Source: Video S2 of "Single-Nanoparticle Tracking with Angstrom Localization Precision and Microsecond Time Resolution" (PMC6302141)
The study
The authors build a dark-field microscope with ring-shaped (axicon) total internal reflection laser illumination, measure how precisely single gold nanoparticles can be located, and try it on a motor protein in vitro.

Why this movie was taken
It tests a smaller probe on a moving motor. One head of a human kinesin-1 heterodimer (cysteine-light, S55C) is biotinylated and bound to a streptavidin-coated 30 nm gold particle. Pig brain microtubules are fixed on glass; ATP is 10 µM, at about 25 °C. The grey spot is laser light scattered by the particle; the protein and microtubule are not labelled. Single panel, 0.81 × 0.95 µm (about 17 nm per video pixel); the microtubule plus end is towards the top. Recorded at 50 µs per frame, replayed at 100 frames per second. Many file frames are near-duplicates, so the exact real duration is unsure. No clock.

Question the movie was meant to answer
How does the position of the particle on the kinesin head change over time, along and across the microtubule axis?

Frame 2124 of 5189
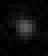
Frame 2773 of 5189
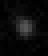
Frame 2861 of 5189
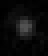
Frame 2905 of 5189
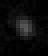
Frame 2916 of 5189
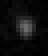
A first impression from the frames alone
A quiet pause at about 41 nm lies halfway between docking sites, so a detached head may be parked rather than loose. By the notes' positions, the main docks near 0, 15, 30, 51, 66, 77 and 93 nm fall within about 3 nm of multiples of 16 nm. The stretch at 40-43 nm does not: it sits about half a head step past 30 nm. The labelled head stays there about 14 ms with little scatter, becomes restless from about 120 ms, then settles near 51 nm. In the other tethered phases the half-step position comes with twice the docked scatter and a sideways lean. Inference: the 4 ms rest at 30 nm was a short true dock, and the head then released into a half-step state in which it was held still, perhaps resting against its bound partner, before it loosened and landed. This would replace the earlier readings of an incomplete landing or a turned particle. ATP binding within 4 ms is unlikely but possible at 10 µM, since the mean wait is about 20 ms. A single event cannot exclude a shifted particle attachment or a brief contact between gold and glass.

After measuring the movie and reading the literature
Quiet pause is probably a docked kinesin head
In the one motor filmed, the quiet pause of the labelled kinesin head near 40 nm (1 of 8 quiet dwells) is most probably an attachment to the microtubule, as the authors label it, although the short steps on either side of it leave its exact binding site uncertain.

Kinesin-1 passes one head ahead of the other. A docked gold-labelled head gives a fairly still spot; a tethered one swings and leans right. The first reader saw a quiet pause near 41 nm, half a step off a 16 nm ladder, and proposed a detached head held still. This is one event in one motor.

The movie cannot settle it alone. Only every ninth frame was available, and raw tracking over many motors could not be done. Two measurements favour the reader. With the ladder fixed at 16 nm, a half-site position fits far better than eight full sites. And the pause's sideways scatter is the largest of the eight dwells, above the other docks and not separable from tethered phases.

Other measurements favour docking. The pause, at 39.6 nm over about frames 2140-2385, shows no rightward lean, unlike the tethered phases. A model using only sideways position calls it docked, though it misses the short excursion before it. The stated window also mixes three phases: a forward excursion, the pause, and a clear tethered phase from about 2400. That last phase averages 6.7±1.3 nm ahead of the pause, 0.60 of the way to the next dock. Four of the six other tethered phases lie at 0.51-0.67; the exceptions have few samples. A parked head that merely loosened should swing around its parking place; this looks like a fresh step from a dock.

The halfway position also rests on the assumed pitch. If pitch is left free, eight even sites 13 nm apart fit best, with the pause on its rung. But 13 nm is not the expected 16 nm, so this describes the trace and does not prove where the sites are.

The source paper plots this very trace. Fig. 8 colours the pause red as bound state B4, between UB3 and UB4, with low scatter from all frames apart from a small rise near 0.23 s. It was assigned by eye. The movie matches that time axis at 0.1 ms per frame, so the pause lasts about 25 ms, not 14.

What remains open is the spacing. Seven steps cover only 93-97 nm, and those around B4 are about 11 nm. The paper's steps spread widely around 16.1 nm, and unpaired short steps of kinesin-1 are known (PMC11009101). Drift, a shifted particle or a short step could each contribute; none was tested.

Conclusion: probably docked (0.83), as the authors drew it; a parked head is not supported but not excluded (0.10).

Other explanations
1. Parked, detached head at a half-step (first reader), about 0.10. For: total advance of 93-97 nm is near 6 x 16; the half-site model wins at fixed 16 nm pitch; intermediate scatter. Against: even then B5 and B6 are misplaced by about 3 nm; no right lean; the next tethered phase is not centred on the pause.
2. A docked head after an unpaired short (~8 nm) step, slip, or protofilament change. This is a sub-case of docking, not separated from an ordinary dock here. For: B3 to B5 is 22 nm (24.6 nm by hand from Fig. 8b), close to 16+8; such steps are reported in PMC11009101. Against: B4 lies in the middle (10.8 and 11.2 nm), not 8/16; no lasting sideways shift (-0.9±1.2 nm).
3. Turned or shifted particle, or gold touching glass, about 0.07 together. Nothing specific supports them; not excluded for one event.
4. Drift or scale error compressing the pitch. Within-dwell slopes of B6 and B8 are -1.8±2.4 and -1.2±1.7 nm per 1000 frames: possible, not shown.
5. Pixel locking: simulated bias under 0.03 nm, and centroids give the same ladder. Excluded.

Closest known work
PMC6302141 (source, opened): same trace, same pause, labelled bound state B4. Left as new: nothing in the event itself, only the unexplained short spacing around it.
PMC11009101 (MINSTED kinesin-1, passages opened): unpaired ~8 nm steps among regular 16 nm ones, ascribed to protofilament switching, a slip, or an inchworm step. Same: short steps of one labelled head. Differs: no scatter measurement of docked versus tethered; sizes nearer 8 than 11 nm.
PMC11136979 (MINFLUX kinesin-1, passages opened): ~8 nm substeps assigned to the unbound head, in pairs making 16 nm. Same: a halfway state. Differs: state taken from step sequence, not from scatter.

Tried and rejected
Pixel locking (rejected). Sideways shift as sign of a protofilament change (none seen). Half-site lattice (worse at free pitch, better at fixed 16 nm, so not decisive). Variance tests (intermediate). Drift (not resolved). Repeat in mmc2 (too noisy). Limits: every 9th frame only (577); segment edges set by eye with Fig. 8 in view; the HMM used a detrend from those segments; Fig. 8b spacings read by hand. p-values treat sampled frames as independent and are post hoc.

